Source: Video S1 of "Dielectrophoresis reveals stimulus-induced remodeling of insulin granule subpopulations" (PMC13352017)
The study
The authors isolate insulin secretory granules from INS-1E cells (rat insulinoma line), label them with antibodies against markers of granule subpopulations, and run them through a microfluidic device by direct current insulator-based dielectrophoresis, which sorts particles by electrokinetic mobility ratio (dependent on size, surface charge and conductivity).

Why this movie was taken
It is a sample of the raw data collection. No cells are in view, only isolated granules in low-conductivity buffer, immunolabelled for VAMP4, a marker of immature granules (bright spots; the methods imply an Alexa 568 secondary antibody). The channel runs between two rows of PDMS triangles; each pair of facing tips is a "gate". The whole device has 27 gates, 25 to 73 µm wide, wider nearer the inlet. The moulded numbers 9 to 12 appear to number the teeth or gates. Applied voltage 1,500 V; widefield fluorescence, 5x objective, recorded at 30 frames per second. Scale bar 250 µm. Whether the source cells were stimulated, when the voltage is switched on, and the playback speed are not stated.

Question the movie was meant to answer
How do the labelled particles behave in the channel and around the gates during a run at this voltage?

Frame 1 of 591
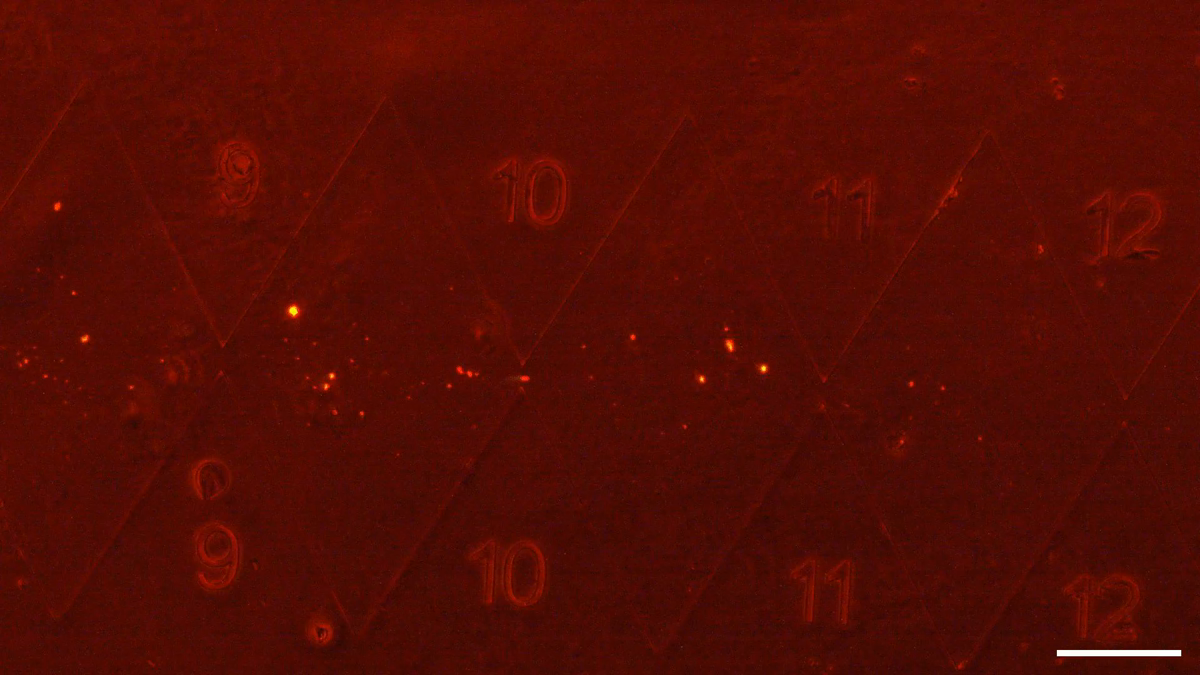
The particles here are insulin granules taken out of the beta cell, so nothing is being secreted and their motion reflects physical properties only. In beta cells, granules bud from the trans-Golgi network carrying VAMP4, a SNARE protein that is largely removed as they mature, while proinsulin is processed and the lumen acidifies. Antibody against VAMP4 should therefore mark the younger granules. Maturation could change a granule's size, membrane charge and conductivity, and the device probes such differences. The field drives electroosmotic flow and electrophoresis along the channel. At each gate the insulating tips squeeze the field, so dielectrophoresis is strongest there and can oppose passage. A granule should stop where these forces balance.

At this moment the VAMP4-labelled particles are scattered in the wide pockets between gates, mostly near the midline, with no dense band at any gate. One particle in gate 10 is smeared along the channel axis while those in the pockets look compact, suggesting rapid transit through the constriction, so transport is probably already under way. One frame cannot establish direction or what drives it. Insulin granules are typically a few hundred nanometres across, far below what this objective resolves, so the largest, brightest spots are probably aggregates, though dense labelling or glare could contribute.

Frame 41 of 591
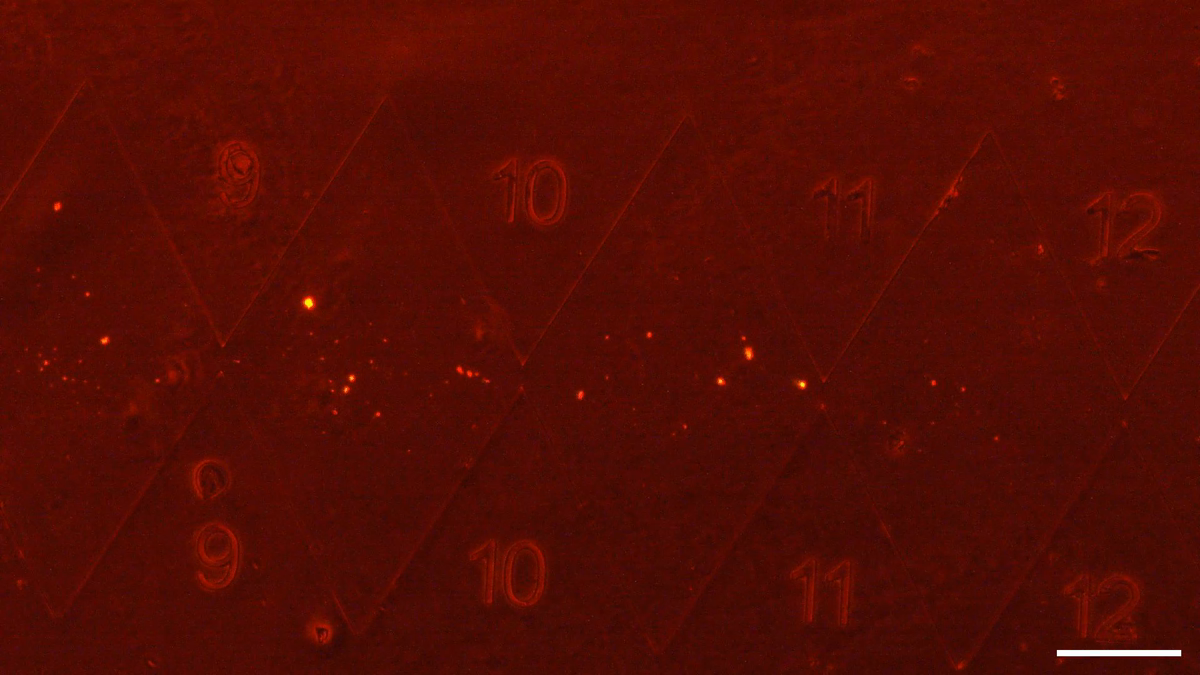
Granules and aggregates are now clearly being carried along the channel from gate 9 toward gate 12, so the system is in net transport. Most mobile VAMP4-labelled particles drift about 30-45 µm, spreading outward beyond a gate and converging before the next. The particle caught in gate 10 leaves quickly and slows as the pocket widens, covering over 100 µm, while a bright one nearing gate 11 accelerates. This fits electroosmotic flow and electrophoresis concentrated in each constriction, although pressure-driven flow would look the same. No mobile particle is stopped, so dielectrophoresis is either too weak to hold these particles or absent because the field is still off.

A few labelled particles just upstream of gate 10 hold position while a fainter one slips past beside them. They could be balanced there by dielectrophoresis, or simply stuck to the channel surface. Adhesion does seem likely for motionless particles elsewhere, including one in the pocket between gates 10 and 11, where field gradients are weaker. VAMP4 labelling alone cannot explain who stops.

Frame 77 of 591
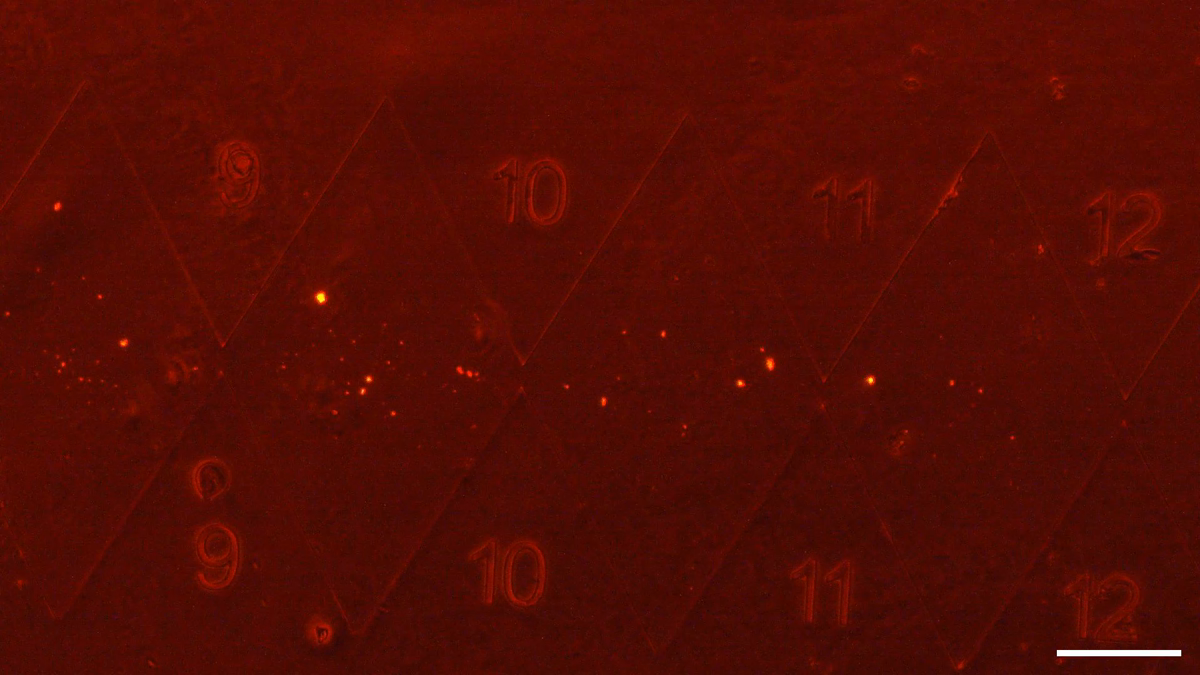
The VAMP4-labelled granules and aggregates remain in net transport, and gate 11 now shows what a constriction does to one of them. The bright aggregate that was approaching goes straight through, fastest around the tips (about 36-42 µm per 6 frames), then slows to about 12 µm per 6 frames as the pocket widens. A fainter particle beside the stationary group also clears gate 10 and slows in the same way, at nearly the speed the brighter one ahead of it had at the same place (both about 2.4 µm per frame just beyond the gate). Such shared speeds are what passive tracers in one flow would show, so nothing yet indicates dielectrophoresis, and pressure-driven flow remains possible.

Particles within the pockets advance more slowly, roughly 25-50 µm, and those nearing gate 11 converge on the midline. Passage of both a bright and a faint particle suggests that brightness, a rough mix of label and aggregate size, does not decide who gets through. The group upstream of gate 10 has not moved or grown into a band, which makes adhesion more likely but does not exclude trapping.

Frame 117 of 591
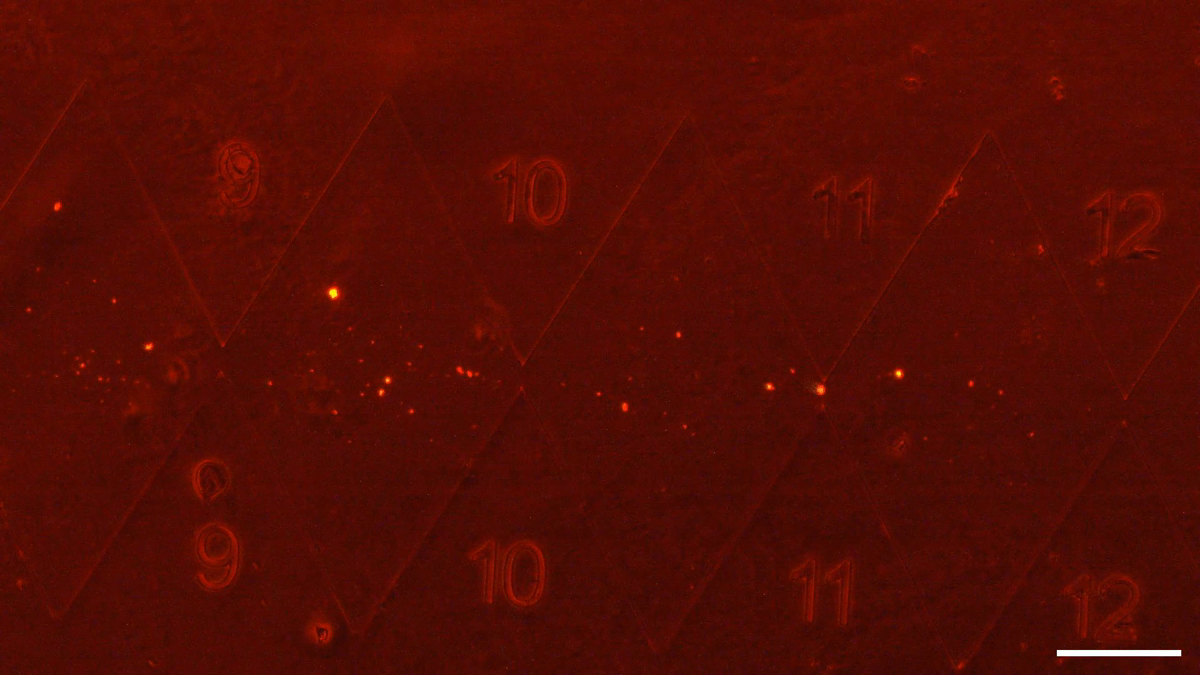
A second large VAMP4-labelled aggregate now enters gate 11 without being held back. It gains speed all the way in, from about 10 µm to about 36 µm per 6-7 frames, while being drawn to the midline, and reaches the tips in the current frame. Dielectrophoretic opposition should slow a particle as the tips squeeze the field, and no slowing shows here, so that opposition is weak or absent. Its speed on the way in and at the tips nearly repeats that of the earlier aggregate at the same places, as one shared flow would give. That earlier aggregate is now slowing from about 12 to 8 µm per interval as the channel widens.

Position seems to set the pace more than brightness does: the brightest aggregate, off-axis beyond gate 9, covers only about 27 µm, while dimmer midline neighbours cover about 38 µm. Such field or flow geometry could mask any mobility differences between granules.

The group upstream of gate 10 stays fixed and gains no members as others pass, strengthening adhesion over trapping.

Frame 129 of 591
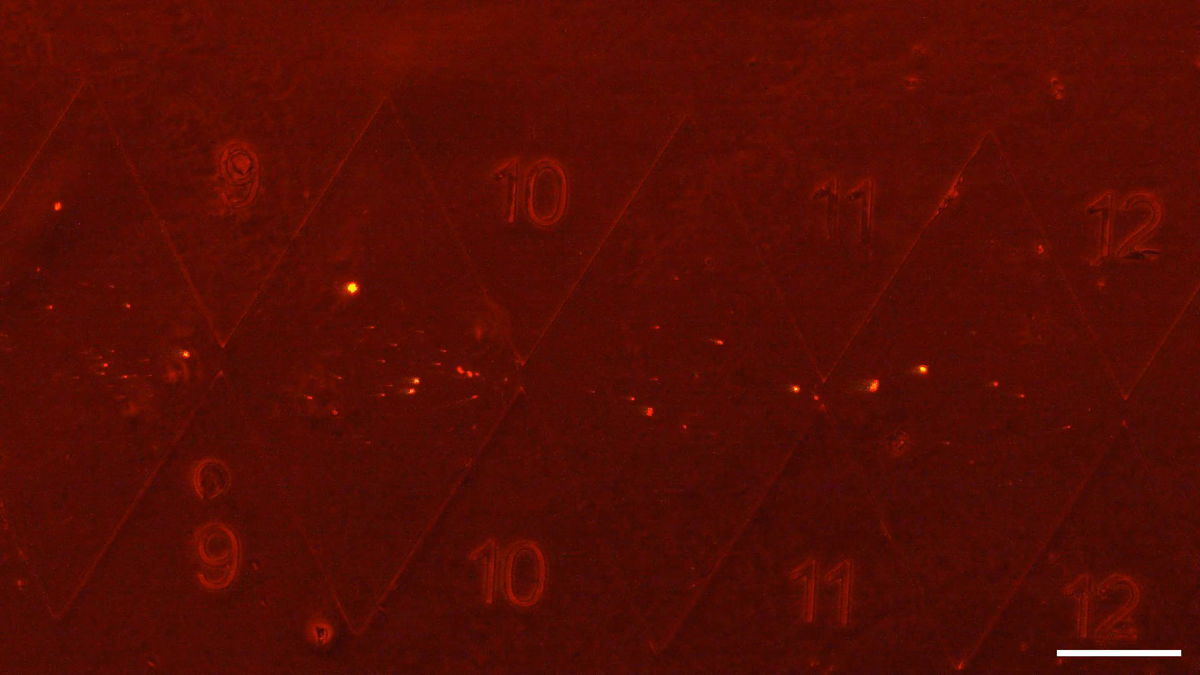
The driving force is stepped up here, probably by switching on or raising the voltage. Mobile VAMP4-labelled particles all begin to speed up together between frames 120 and 123, roughly fivefold, whether in a pocket or near a gate. The aggregate beyond gate 11 jumps from about 2 to 10 µm per 2 frames while its channel widens, so geometry cannot explain it. A sudden pressure change remains possible. The earlier slow drift may therefore have been mostly residual pressure flow.

Differences between particles now emerge: between gates 10 and 11, a dimmer particle covers about 18 µm per 2 frames, a brighter aggregate about 11, though before the step both moved at nearly the same slow pace. This could reflect differing electrokinetic mobility, although local field and depth also matter.

A small particle coming down along the upper tooth of gate 11 is carried across the gate mouth toward the lower tip and slows there, where the constriction should speed it up, possibly an early sign of opposition. The fixed group upstream of gate 10 does not respond, strongly favouring adhesion.

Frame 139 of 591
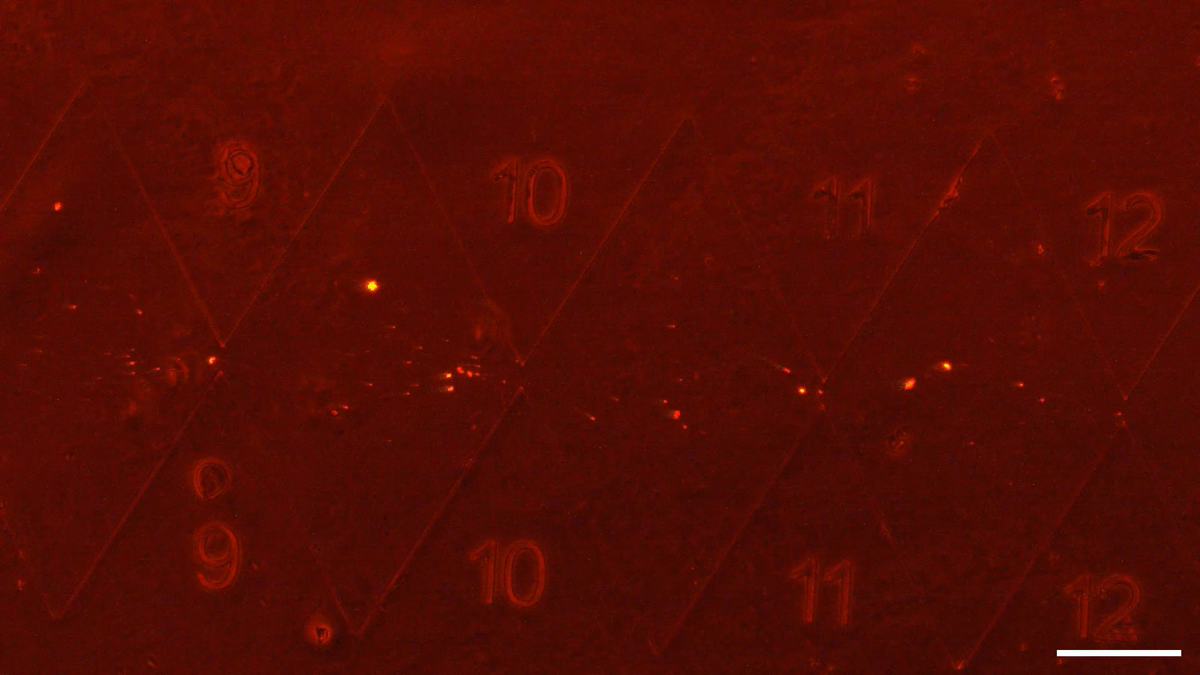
An opposing force, probably dielectrophoresis, now appears able to stop a particle at a gate, because a VAMP4-labelled aggregate approaching gate 9 brakes instead of accelerating. It covers about 20 µm in the first 2 frames, slows steadily, and stands still by about frame 137, some 20 µm short of the tips. At gate 11 another bright particle creeps about 12 µm and then barely moves, and the small particle beside the tips almost stops too. Before the step, aggregates accelerated through a gate. Electrokinetic drift rises with field strength, but dielectrophoretic force rises with roughly its square, so a higher voltage should favour holding. Nonlinear electrophoresis also grows faster than the field and is argued to dominate trapping in related devices (PMC8227112); these frames cannot separate the two, so dielectrophoresis here means the force the device is designed around. Snagging at the tips remains possible, but gradual braking at two gates argues against it.

Elsewhere transport continues: the brightest aggregate covers about 41 µm in 10 frames, compared with 27 µm in 40 before the step. A bright pair nears the fixed group at gate 10 without slowing, while a dimmer particle rushes toward gate 11. Whether these stop too will show how selective holding is.

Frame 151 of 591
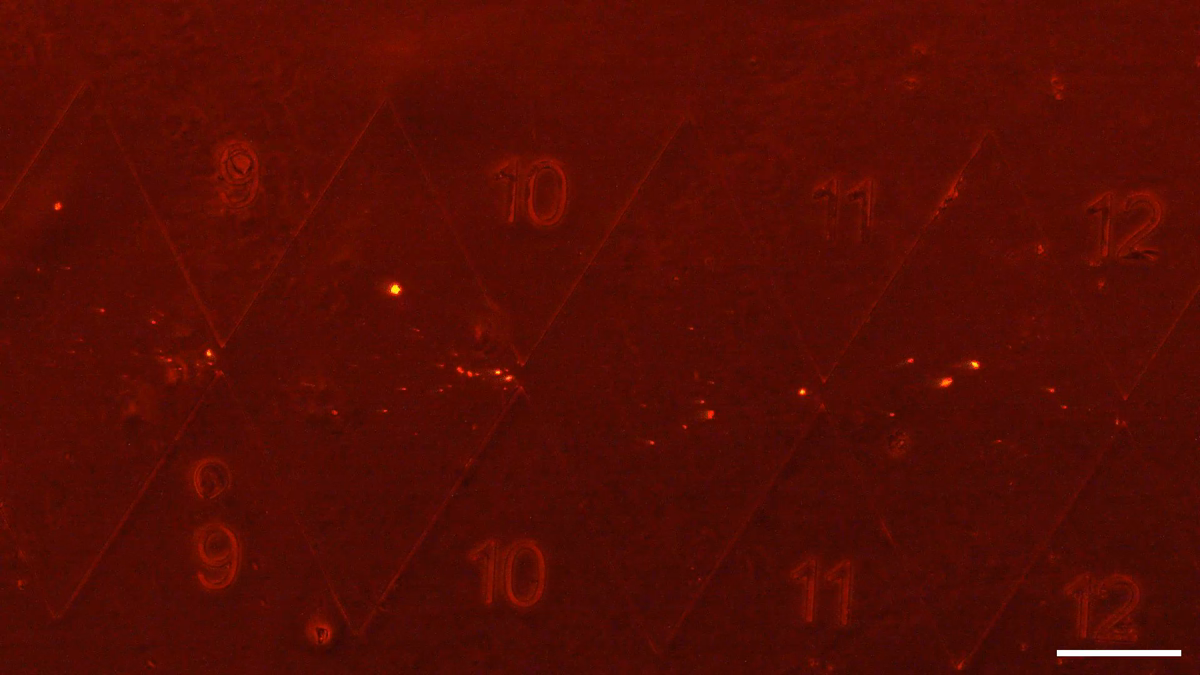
The gates now seem to be sorting VAMP4-labelled particles: the bright aggregate at the entrance to gate 11 stays put, while the dimmer particle that was rushing in passes through close to the upper tip, travelling about 250 µm in 12 frames to emerge beyond it. The small particle that had been held for about ten frames in the mouth of gate 11 slips through at the same moment, around frame 142, so the weaker holding of small particles can be temporary and easily upset. Stronger opposing dielectrophoresis on the aggregate, probably because of its larger size, could explain why it alone remains, though the paths differ. Selection by granule maturity cannot be inferred.

At gate 9, the halted aggregate shifts about 15 µm toward the upper tooth and slightly back upstream. It therefore looks suspended near a force balance rather than stuck, which weakens the snagging explanation. Dimmer particles crowd in behind it.

The bright pair passes the fixed group at gate 10, reinforcing adhesion for that group. The leading particle eases from about 22 to 17 µm per 2 frames near the tips, where a narrowing channel should speed it up. That suggests growing opposition, but neither particle has stopped.

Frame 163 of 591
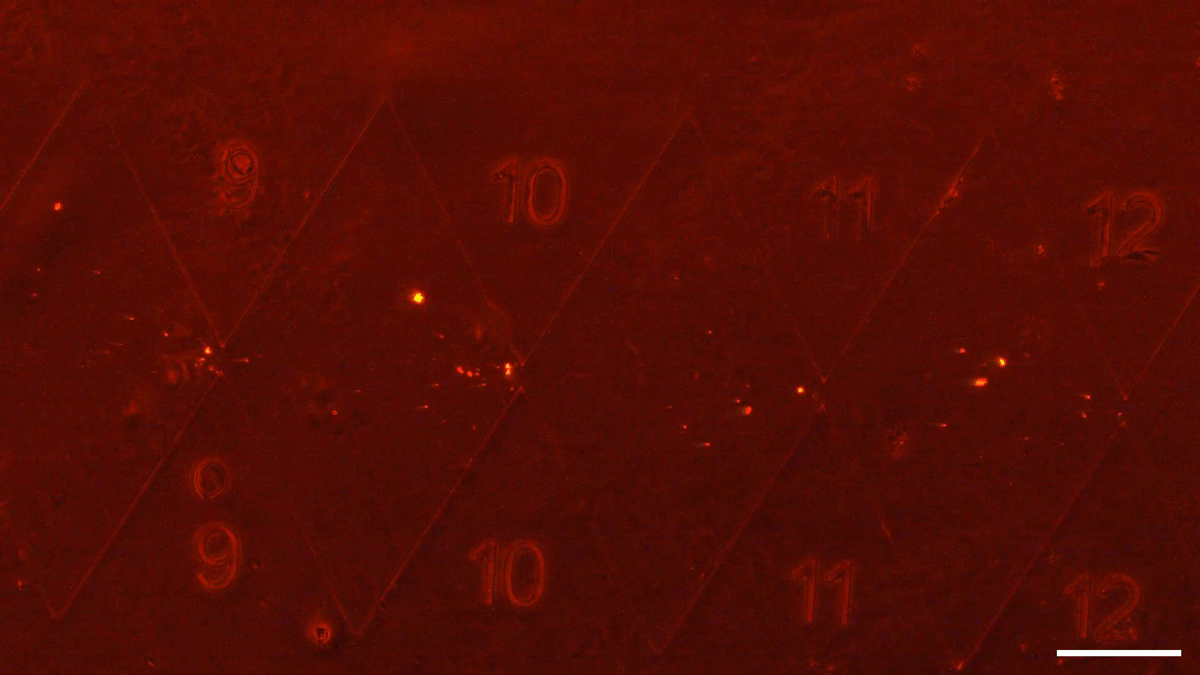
Dielectrophoresis now appears to hold particles at a third gate, completing the test set by the bright VAMP4-labelled pair at gate 10. The leader stops almost at once, about 30 µm short of the tips. The follower closes up within 2-4 frames and settles beside it, and both stay there. Lying across the channel rather than one behind the other, they probably share a line where forward drift and dielectrophoretic opposition cancel. Adhesion at that same spot would need a coincidence, although contact between the two cannot be excluded. The aggregates at gates 9 and 11 also stay put.

Transport has not ceased. Between gates 11 and 12, two bright aggregates cover about 55 and 70 µm, while dimmer neighbours cover about 100 µm, and a faint particle appears to emerge beyond gate 9. Holding therefore remains selective, and the brighter particles, probably larger aggregates, tend to move more slowly. Granule maturity is not needed to explain this, since all carry the same label.

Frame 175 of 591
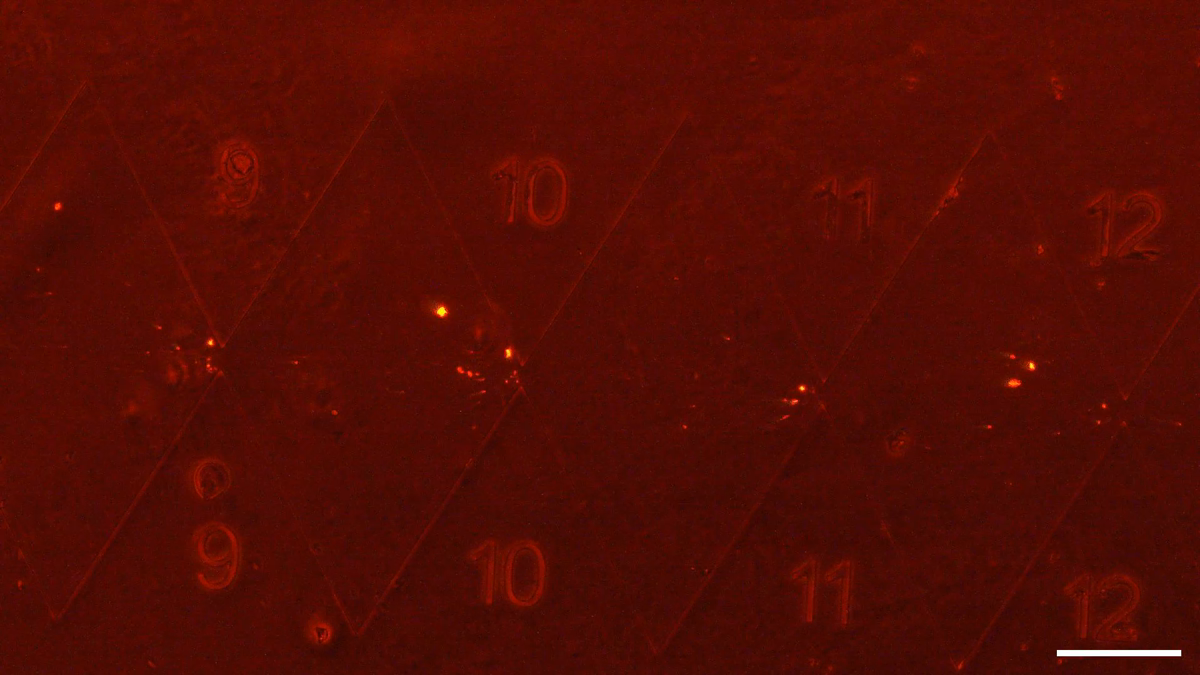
The gates are now beginning to collect VAMP4-labelled particles. At gate 10 the halted bright pair makes no downstream progress, but slides about 30 µm toward the upper tooth and draws into a nearly single spot. I said both stayed put; they are held along the channel but still mobile across it, as at gate 9. That supports suspension near a force balance over adhesion, and contact or overlap could explain their apparent merging. Several dimmer particles gather beside them just short of the tips, so holding is not confined to the brightest aggregates.

Holding remains leaky: faint streaks emerge beyond gate 9, and the dimmest particles probably escape. At gate 11 the stopped aggregate stays while another bright one closes in, covering about 95 µm without clear braking yet. The brightest aggregate covers about 55 µm on its way to gate 10, still too far upstream to test whether it will be held.

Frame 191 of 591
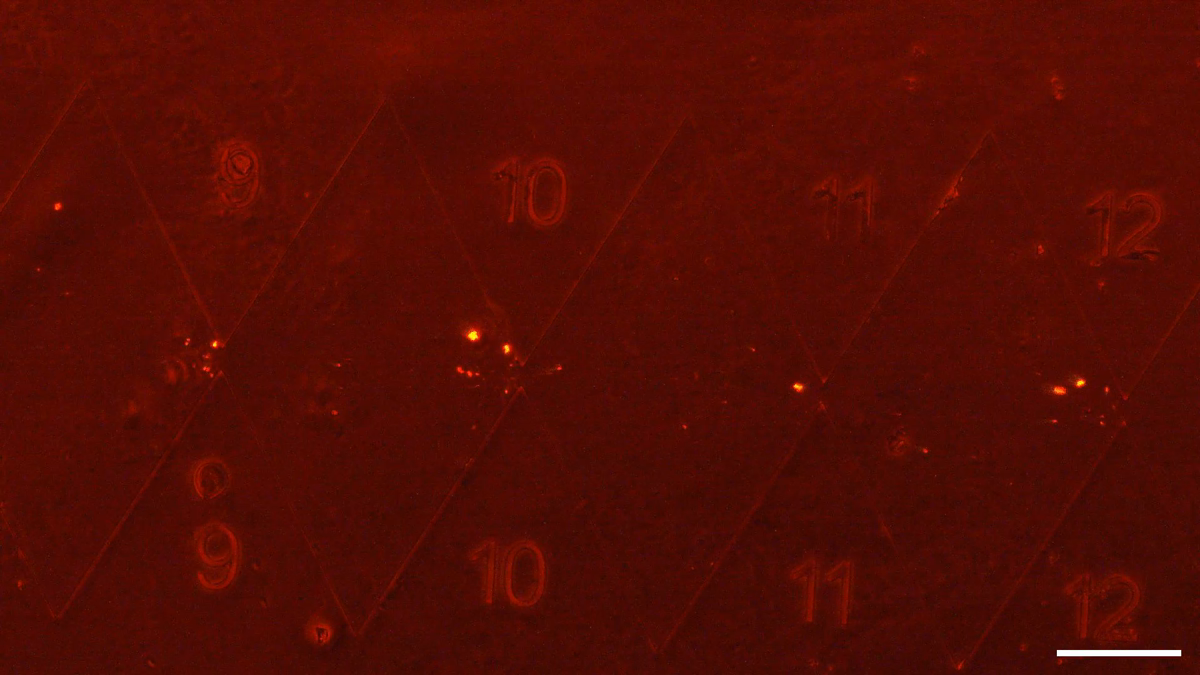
The gates keep trapping some VAMP4-labelled particles while leaking others, and gate 11 shows both outcomes. The second aggregate runs about 30 µm toward the tips, slightly past the one already held, stalls around frames 180-183, then moves back upstream and joins it as one spot by about frame 188. Such a reversal cannot come from adhesion to the wall. It suggests that dielectrophoresis outweighed forward drift there, while attraction between neighbouring field-polarised particles probably helped to pull the two together. Whether they truly bind is unresolved.

A dimmer particle that was beside them shoots through, then slows from about 50 to 20 µm per 2 frames as the pocket widens. Another streaks out beyond gate 10, where the brighter spot remains held, so retention is still selective.

The brightest aggregate has advanced about 80 µm toward gate 10, and the two large ones about 95 µm toward gate 12. None brakes yet, presumably because they remain outside the steepest field gradient.

